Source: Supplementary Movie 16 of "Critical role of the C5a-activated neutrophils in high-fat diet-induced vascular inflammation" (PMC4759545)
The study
The authors feed mice a high-fat diet or normal chow, film the femoral artery in the living, anaesthetised animal by intravital fluorescence microscopy, and test what the complement fragment C5a and different white blood cells do in the vessel.

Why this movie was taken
It is the control for a movie of a mouse given a C5a-receptor antagonist. A wild-type C57BL/6 male on high-fat diet for 4 weeks received only the vehicle, PBS, by intraperitoneal injection. Rhodamine 6G, a dye that makes circulating leukocytes fluoresce, was injected into the opposite femoral vein before filming. Single greyscale panel, brighter meaning more fluorescence; 20x water-immersion objective, left femoral artery at the level of the epigastric branch. The paper says movies were recorded for 1 min at 5 frames per second, but this file has only 61 frames, so the frame interval is uncertain. No clock or scale bar in the frames.

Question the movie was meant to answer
How do labelled leukocytes behave at the artery's inner surface in a high-fat-diet mouse given vehicle alone, for comparison with an antagonist-treated mouse?

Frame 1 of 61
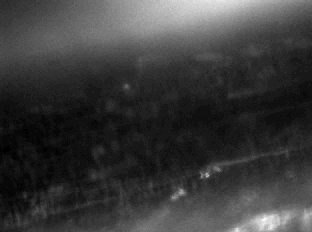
The femoral artery crosses the field obliquely as a dark band between brighter tissue, its blood dark because red cells exclude rhodamine 6G. The dye collects in mitochondria, so it marks leukocytes (and, more weakly, platelets) and can also stain cells of the wall. The fine striations across the vessel axis are probably circular smooth muscle of the media.

A healthy artery's endothelium holds few leukocytes, because flow is fast and adhesion molecules are scarce. In inflamed arteries, selectins catch passing cells and let them roll, and chemoattractants then activate integrins that arrest them. C5a can promote this by acting on its receptor on myeloid cells and endothelium. Four weeks of high-fat diet may have primed this wall; with only PBS given, C5a signalling is not blocked, so this animal supplies the comparison for the antagonist.

At the start, several faint, rounded, cell-sized spots lie over the vessel, consistent with leukocytes at or near the endothelium, one of them sharper than the rest. Short streaks along the axis may be cells carried by flow during the exposure. The brightest clusters and the long thin line near one edge could be adherent cells, or stained wall or perivascular structures. One frame cannot separate rolling from arrest; persistence and displacement will.

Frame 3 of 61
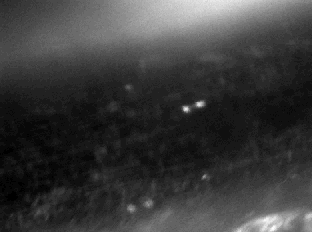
Leukocytes are rolling along this artery's endothelium. One near mid-vessel and one near the far edge each appear as two compact images, and both advance along the axis by two to three cell diameters per frame. The leading image in one frame lies close to the trailing image in the next, so each pair is probably one cell that paused twice during an exposure, not two partners; the wider gap at the edge then means a longer step. Cells carried freely smear into long streaks, so the wall must be slowing these ones. Selectin bonds probably do this, forming at the leading edge and breaking at the trailing edge under shear.

The long line I considered a wall structure was probably a fast cell's path: it ended at a leukocyte beside the small bright cluster upstream of the edge cell, and it has vanished. For one frame a bright, compact cell lies against the cluster; now it is gone and the dimmer cluster remains at its site. That cell was probably caught briefly and lost.

The faint rounded spots keep their positions, so they may be arrested leukocytes or stained wall cells. Capture evidently occurs with vehicle alone, but its dependence on C5a remains untested here.

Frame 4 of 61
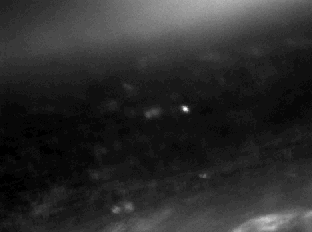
The leukocytes continue downstream in uneven steps, as expected when each cell hangs on only a few short-lived bonds. The mid-vessel cell is compact where its leading image last lay, and dim and drawn out along the axis at a new position about four diameters further on. Its step has nearly doubled, probably because several selectin bonds failed within this exposure after a brief hold. Partial loss of focus as the cell lifted from the wall could add to the dimming.

The edge cell also advances from its last leading position, but its step shortens to about two diameters while its neighbour's lengthens. The two cells' bonds therefore seem to fail independently, which a shared surge in flow would not explain.

The small cluster upstream stays put, as do the faint spots, consistent with firm adhesion or stained wall. The whole field dims, so their fading need not mean release.

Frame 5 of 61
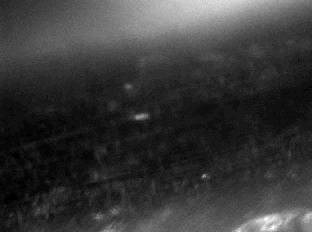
The mid-vessel leukocyte loses its hold on the endothelium. It first shows as a short, bright smear beginning where its leading image last lay, so it was still rolling, by about two cell diameters. A thin, faint streak then runs on from the smear's downstream end to the edge of the field. Flow probably carried the cell away within this same exposure once its last selectin bonds failed, although another free cell on the same line cannot be excluded. Rolling here is therefore reversible.

The edge cell keeps rolling at about two diameters per frame, so the loss reflects that cell's bonds or its patch of wall rather than a general surge.

One faint spot beyond the mid-vessel lane brightens and rounds up in place. The wall striations sharpen too, so the artery may have moved into focus, but the spot brightens more than its fainter neighbour, so a leukocyte may be passing over it. Arrest and a stained wall cell also remain possible. The upstream cluster holds, and its earlier fading was not release.

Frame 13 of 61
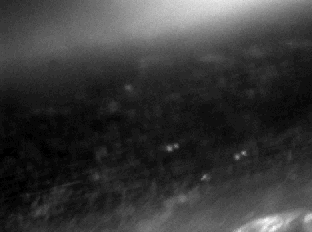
Two leukocytes shift from fast transit to slow rolling along the endothelium. One enters from upstream in long steps, then settles to roughly one cell diameter per frame. The other first shows as a blurred cell in mid-vessel, moving about three times faster than it does now, and it sharpens as it slows. That suggests it came out of the stream into contact with the wall in focus. Probably more selectin bonds now hold each cell at once, perhaps helped by partly activated integrins. Near the edge, at least two further leukocytes, one broad and blurred, travel past the cluster; the sharper one lurches in larger, uneven steps. Holding strength thus varies between cells or wall sites.

A leukocyte also moves off from the faint spot that had brightened, takes long steps downstream and fades from view, while the spot stays at its usual brightness. The brightening was probably that passing cell rather than a change in the spot.

The small upstream cluster stays fixed while rollers pass, strengthening the case for firm adhesion. None of this yet tests C5a.

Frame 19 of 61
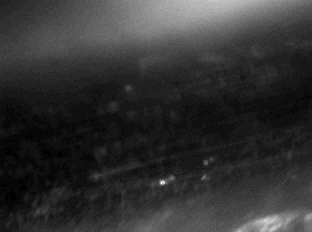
The artery's endothelium is losing, catching and slowly carrying leukocytes at the same time. The slow roller in mid-vessel leaves only a dim image where it last was and is then gone. Since each roller is probably recorded at two successive moments, the missing leading image suggests that its bonds failed abruptly and flow swept it out of focus.

The other slow roller keeps to about one cell diameter per frame without arresting. Another leukocyte appears faintly just upstream of the fixed cluster, with no visible approach, then sharpens, brightens and rolls past it about twice as fast. It was probably captured from the stream there, though a cell rising into focus would look similar. The two speeds suggest differences in bond number, local shear or cell activation.

The cluster stays put as the cell passes, which favours firm adhesion, and shows no sign of capturing it. Brief long streaks along the axis are probably free-flowing cells. Rolling thus remains reversible with vehicle alone.

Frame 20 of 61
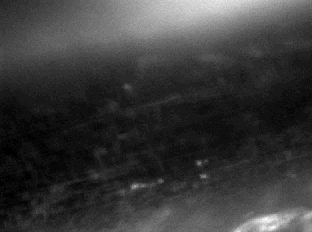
The faster of the two rolling leukocytes, which had just passed the fixed cluster, slips downstream along the endothelium. It covers about four cell diameters, roughly two to three times its previous step, and its leading image is drawn out along the axis. Most of its selectin bonds probably failed within this interval. The smear is brightest at its downstream end, so new bonds may already be slowing the cell.

The neighbouring roller still advances only about one cell diameter. A pulse-driven surge in flow should have affected both, so the slip more likely reflects that cell's own bonds or its patch of endothelium.

The small cluster holds its site apart from the slight shift shared with the wall, which again favours firm adhesion, and the faint spots also persist. A new long streak in mid-lumen is probably a leukocyte moving freely in the stream. No roller arrests here.

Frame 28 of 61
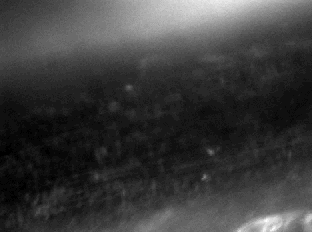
The endothelium loses two rolling leukocytes over this interval and gains another slow one. The roller that had slipped first becomes compact again while still moving quickly, which supports brief re-tethering, but it then vanishes. The slow roller doubles its step to about two cell diameters per frame, then jumps several diameters as an axial smear and also disappears. Both cells were probably swept away as their bonds failed, although leaving the focal plane would look similar.

Both slips began along nearly the same stretch of wall, just downstream of the fixed cluster. This makes a local cause, such as sparse selectin ligands or higher shear, more likely than a defect in one cell.

The new leukocyte, already slow when it first becomes visible upstream, rolls at about one cell diameter per frame throughout and now draws level with the cluster. Its steady pace during its neighbour's slip argues against a general flow surge. The cluster still holds, favouring firm adhesion, and no roller arrests.

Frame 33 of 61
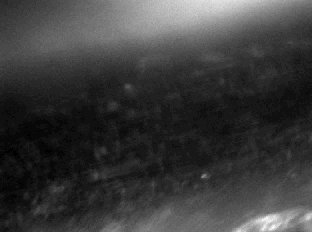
The last leukocyte still rolling in focus loses its hold just downstream of the fixed cluster. It first keeps a slow pace of one to two cell diameters per frame. It then smears along the axis, roughly doubles its step, slows somewhat and disappears. Its selectin bonds probably failed in part, re-formed briefly, then let go, although rolling out of the focal plane would also end the track. It is the third roller to speed up along this stretch, which strengthens the case for a local cause, such as sparse ligand or higher shear.

Beyond the lumen edge, two broad, blurred discs drift parallel to the artery in the same direction, at about that fast pace. They are probably defocused leukocytes at another depth or in a parallel vessel; floating material is possible.

The cluster and faint spots persist. With vehicle alone, rolling remains transient here, and no roller converts to arrest.

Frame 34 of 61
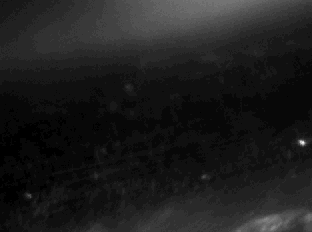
Two leukocytes have newly come into focus at the endothelium after the previous rollers were lost, so the artery still seems to be recruiting cells from the stream. They appear at opposite ends of the visible segment, and each is compact rather than drawn out along the axis. That fits cells already slowed by selectin bonds, probably captured outside the field or rolling into focus, but one position each cannot separate rolling from arrest. One is much brighter than the other, perhaps because it is better focused or holds more dye-loaded mitochondria; brightness alone does not identify the cell type.

A long, thin axial streak in the lumen is probably a leukocyte carried freely by flow, which would make the contrast with the two compact cells one of wall contact.

The fixed cluster holds its site, as do the faint spots. They dim along with the surrounding tissue because each frame seems to be scaled to its brightest object, now the new cell, so this is not evidence of release.

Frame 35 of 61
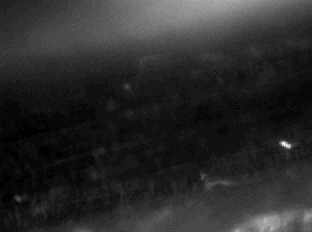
Both newly visible leukocytes prove to be rolling along the endothelium, not arrested. After allowing for a slight shift shared with the wall, the brighter one advances about two cell diameters downstream and the dimmer one about one. Their selectin bonds probably slow them without holding them. The brighter cell's image is stretched obliquely to the artery's axis, so pulse or breathing movement of the wall probably contributed to it, and the stretch need not mean slipping.

Beside the fixed cluster, a curved trail about four cell diameters long appears, probably left by a third leukocyte moving faster. The trail's brighter patch at the downstream end could mean that the cell slowed there, perhaps by tethering, and wall movement may explain the bend. A wall structure entering focus remains possible.

The cluster stays in place, again favouring firm adhesion, but capture by it is not shown. Tissue brightness recovers while the faint spots persist, confirming that their dimming was not release.

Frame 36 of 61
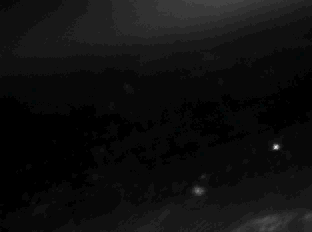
A third leukocyte now appears to be slowing against the endothelium. The curved trail beside the fixed cluster is replaced by one rounded cell just downstream of where the trail ended. The trail was therefore probably this cell's fast path, which weakens the wall-structure alternative. The cell covered several diameters while leaving the trail, but its image now lies only about one to two diameters beyond the trail's end, as expected if new selectin bonds caught it. A different cell entering focus could look similar, and its soft outline suggests that it lies slightly out of focus.

The brighter leukocyte keeps rolling, at one to two diameters per frame, and is round again, so its oblique stretch was probably movement blur. The dimmer roller is no longer visible; it may have left the field, detached or been lost in the general dimming.

The cluster stays put, and the faint spots fade with the tissue, so release is not shown. Neither visible roller has arrested.

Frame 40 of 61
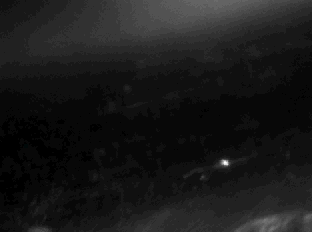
The artery holds one leukocyte in steady rolling while another slips, so rolling stability differs between cells in the same field. The sharp, bright leukocyte advances a little under two cell diameters in every frame and now nears the fixed cluster. Selectin bonds are probably breaking and re-forming at a balanced rate beneath it.

The softer leukocyte first rolls at nearly the same pace, confirming that it had been caught. It then lurches roughly eight of its own diameters within one frame and takes a smaller step to the edge of the view, as a dim, broadened disc. It probably lost most of its bonds, although a different cell could have appeared there. Its neighbour's unchanged pace argues against a flow surge, and this fourth slip downstream of the cluster again suggests a local cause.

A faint streak extends both ahead of and behind the bright roller. It is probably a free-flowing leukocyte's trail, since membrane tethers are usually much shorter. The cluster holds, and neither roller arrests.

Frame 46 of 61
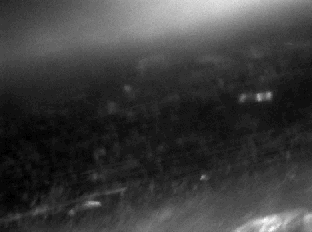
The artery captures more leukocytes, then loses its bright roller to the stream. Two cells appear side by side just downstream of the fixed cluster. One lies where the earlier axial streak ended, so it was probably a fast cell caught by new selectin bonds. Their separation across the flow suggests two distinct cells rather than one recorded twice. Both roll at roughly one to three diameters per frame, with one pulling ahead; then they blur and only one is clearly followed.

The bright roller passes the cluster at about two diameters per frame, then stretches forward and is replaced by a long axial streak. The streak starts just where that forward stretch ended and runs to the field edge, so flow probably swept the cell off when its bonds failed. It is lost along much the same stretch as earlier rollers, which fits weaker holding there, although the two side-by-side cells rolled through it. A shorter streak nearby is probably the remaining neighbour slipping.

On the opposite side of the lumen, a newcomer becomes a row of spots, either one cell moving unevenly or several. The cluster holds, still favouring adhesion. The brighter tissue reflects display rescaling now that the brightest cell has gone.

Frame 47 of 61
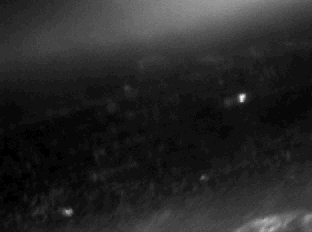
The leukocyte that was slipping downstream of the fixed cluster has probably been caught again by the endothelium. Its axial streak gives way to one compact cell almost exactly where the fainter leading image lay, so it covered about three cell diameters and then slowed sharply. New selectin bonds probably formed before flow could carry it off; one frame cannot tell a brief pause from arrest.

On the opposite side of the lumen, the row of spots now looks like one leukocyte rather than several. The leading spot is where the sharp cell now sits, with a fainter image about two diameters further downstream. This cell is compact and still advancing, so it is rolling on that wall region too.

The long axial trail has gone, confirming fast transit; whether it was the earlier bright roller remains unknown, as no matching cell reappears. The cluster persists, dimming only with the whole field.

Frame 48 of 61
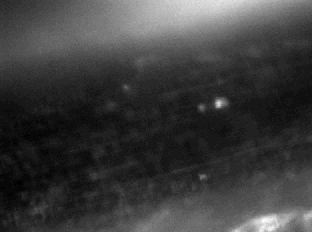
The endothelium has lost the leukocyte it seemed to have just caught. That cell, compact downstream of the fixed cluster one frame ago, has vanished with no trail or displaced image, so my "catch" was at most a momentary pause, not arrest. Its few new selectin bonds probably failed under shear and flow carried it out of view, although loss of focus could look similar.

On the opposite side of the lumen, the bright leukocyte keeps rolling. It advances a little over two cell diameters, landing slightly past its previous fainter leading image, and a new faint image now lies about two diameters ahead. That repeat supports one cell recorded at two moments, with tethers still breaking and re-forming at a roughly balanced rate.

A new long, thin axial streak passes beside the cluster and is probably a leukocyte in free flow. The cluster stays put, again favouring firm adhesion, and the faint spots persist as the whole field brightens.

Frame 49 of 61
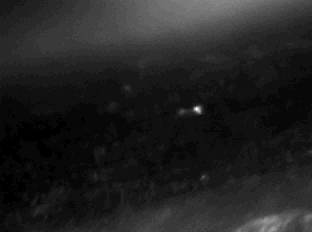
The bright leukocyte on the opposite side of the lumen from the fixed cluster keeps rolling, so the endothelium is still slowing it without stopping it. It advances a little over two cell diameters, matching its last step. It again lands just past its earlier fainter leading image, now the third match in a row, so one cell recorded at two moments remains the best reading. A dim bridge now joins the two images and probably records the cell's path between them, since a membrane tether would be expected to trail upstream. Near-equal steps suggest that selectin bonds are forming at the front about as fast as they break behind, with too little integrin activation for arrest.

The axial streak beside the cluster has gone, consistent with free flow. A faint spot at the upstream edge may be an arriving leukocyte, but one frame cannot establish this. The cluster moves only with the wall, and the faint spots persist despite the general dimming, so neither shows release.

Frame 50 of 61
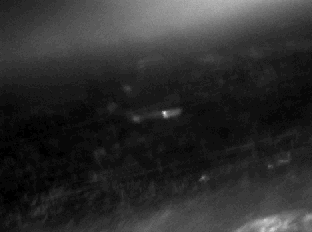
The bright leukocyte on the opposite side of the lumen from the fixed cluster speeds up, ending its run of even steps. Its drawn-out image begins where its fainter leading image was and sharpens at the downstream end. A dim bridge then runs to a new faint image nearly four cell diameters ahead, about twice the previous gap. The cell probably rolled, hesitated, then lurched as several selectin bonds failed together; the compact leading image suggests that new bonds may have slowed it again. The balance I inferred between bond formation and breakage was therefore temporary.

The faint spot at the upstream edge now looks like an arriving leukocyte: a compact spot and a bent trail lie several diameters downstream of it, on the cluster's side. Wall movement probably bent the trail. With both cells moving fast and no steady roller for comparison, a pulse-driven surge cannot be excluded.

The cluster holds its site, and neither moving cell has arrested.

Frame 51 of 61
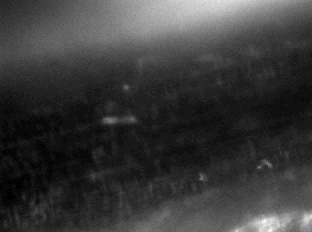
One of the two moving leukocytes slows on the wall while the other is probably released. The bright cell opposite the fixed cluster starts its new path almost exactly where its faint leading image lay, so it held there only briefly. It covers about three to four cell diameters, drawn out along the axis and brightest at the downstream end, where it probably lingered. A thin, faint streak then runs from that end to the edge of the field, as if the last selectin bonds failed and flow carried the cell away within the same exposure. Another free cell on the same line is possible but less likely.

The arriving cell upstream of the cluster resumes from its last compact position and advances a shorter distance than before, so it now looks like a roller slowing on the wall. Its peaked trail fits wall motion: the cluster and faint spots are smeared across the axis as well, probably by the pulse or breathing.

The opposite fates of the two cells favour changes in each cell's own bonds over a shared swing in flow. The cluster keeps its site, and no roller has arrested.

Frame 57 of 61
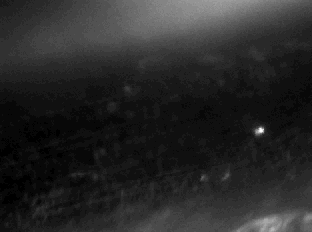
The endothelium abruptly captures a very bright leukocyte near mid-vessel, the clearest capture so far. The cell appears as a round body with a tapering trail of several diameters upstream, then moves less than one diameter in the next frame. The trail is probably its fast path into the first selectin bonds; a membrane tether is less likely, since the trail has gone while the cell has hardly moved. One short step cannot distinguish very slow rolling from arrest.

The leukocyte upstream of the fixed cluster settles into steady rolling at about one diameter or less per frame and approaches the cluster. The bright roller on the opposite side has not reappeared, consistent with release. Another cell just downstream of the cluster is compact for a single frame, with a faint streak leading on downstream, and is then gone; it was probably held for only an instant. One cell rolls steadily while another catches and loses hold, which again favours cell- or site-specific bonding over a shared swing in flow.

Long axial streaks show fast cells still passing. The cluster holds its site, dimming with the field.

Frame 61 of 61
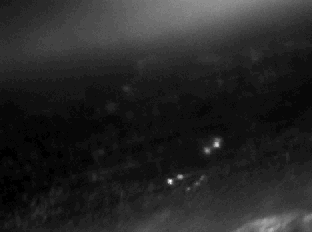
The newly captured leukocyte in mid-vessel proves to be rolling, not arrested. It creeps downstream by less than one diameter per frame, then sends a faint smear ahead and slips about four diameters, before easing back to roughly two. Its selectin bonds probably failed together and then partly re-formed. The leukocyte beside the fixed cluster keeps to one or two diameters per frame throughout that slip, which argues against a shared flow surge. It passes the cluster without stopping, and the cluster stays put, so capture by it is again not shown.

Just downstream of the cluster a bright leukocyte appears as two compact images, roughly where an axial streak had been heading one frame earlier. It was probably caught from the stream, but the movie ends before its fate is clear.

With vehicle alone, the endothelium repeatedly captures leukocytes into reversible rolling, and no followed roller clearly converts to lasting arrest. The cluster and faint spots that persist may be adherent cells or stained wall. Whether C5a drives any of this needs the antagonist movie.

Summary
Inflamed artery endothelium can slow passing leukocytes through selectin bonds that form and break under flow; chemoattractants such as C5a can then activate integrins and arrest them. This movie shows movement only, so the bonds are inferred. Times are frame numbers because the interval is uncertain. The wall sways about every three frames; if that is ventilation, five frames per second and a clip of about 12 s fit far better than one frame per second.

Rhodamine-labelled leukocytes roll from the first frames, and one appears to be swept off by frame 5. By frame 13 two have settled into slow rolling, and by frame 19 one is lost while another slows beside a small fixed cluster. Slips and losses follow through frame 33. New rollers appear at frames 34–36; one slips by frame 40 while its neighbour keeps pace, and that neighbour is itself carried off by frame 46. Another rolls on the opposite side of the lumen by frames 46–49, lurches at frame 50 and is probably released in frame 51. By frame 57 a very bright cell has been abruptly slowed; it creeps, then slips before frame 61. Long streaks throughout are probably free-flowing cells. The wall thus catches and loses leukocytes repeatedly, while the cluster and several faint spots persist.

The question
With vehicle alone, leukocytes repeatedly touch the artery's inner surface and roll reversibly, at uneven speeds, with about three compact moving cell images in focus per frame. Frames 13, 19, 35, 48 and 61 show rollers; frames 5, 20, 40, 46 and 50 show slips, lurches or losses. No followed roller clearly arrests. The persistent cluster and spots (compare frames 1, 19, 35, 48 and 61) may be adherent leukocytes or stained wall. Similar femoral-artery studies call a cell adherent if it stays still for at least 3 s (PMC3098847, PMC4732655); at five frames per second the cluster would qualify, if it is a leukocyte.

In the companion antagonist movie, the same count finds no compact cell over the lumen in 61 frames, though faint streaks show labelled cells still flowing. The 4-week normal-chow movie is almost as empty, and the untreated 4-week high-fat movie has about ten images per frame. These contrasts fit C5a-receptor signalling supporting wall contact, but each is one recording. Focus and staining differ between them, and most rollers here are probably recorded twice per frame, so the counts are only a guide.

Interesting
First, neighbouring leukocytes change speed independently: one slips while another keeps pace (frames 4–5, 20, 39, 59–60). This could mean that bond number or activation differs between cells. I am fairly confident of the pattern, less of its cause. Faster imaging with an ECG trace, plus P-selectin or PSGL-1 blockade, would test it. The ECG would also show whether the two or three images per frame are pauses between heartbeats, which is my guess.

Second, several rollers lose their hold just downstream of the fixed cluster (frames 20, 25, 30–32, 39, 46), suggesting sparse ligand or raised shear there. Confidence is low, because two cells rolled through that stretch together (frames 41–45) and loss of focus can mimic detachment. Tracking many cells alongside labelled selectins and flow mapping would test it.

Third, some losses leave a trace: a roller's smear continues as a faint streak to the field edge (frames 5 and 51), or a streak starts where the roller was last seen (frame 46). This suggests abrupt release into flow rather than fading from focus; confidence is moderate, since another free cell could share the line. The cluster, by contrast, stays put while rollers pass uncaught; it could be an adherent leukocyte, a leukocyte–platelet aggregate or a stained wall cell. Ly6G, CD115 and CD41 antibodies, endothelial labelling and depth-resolved imaging would identify it.

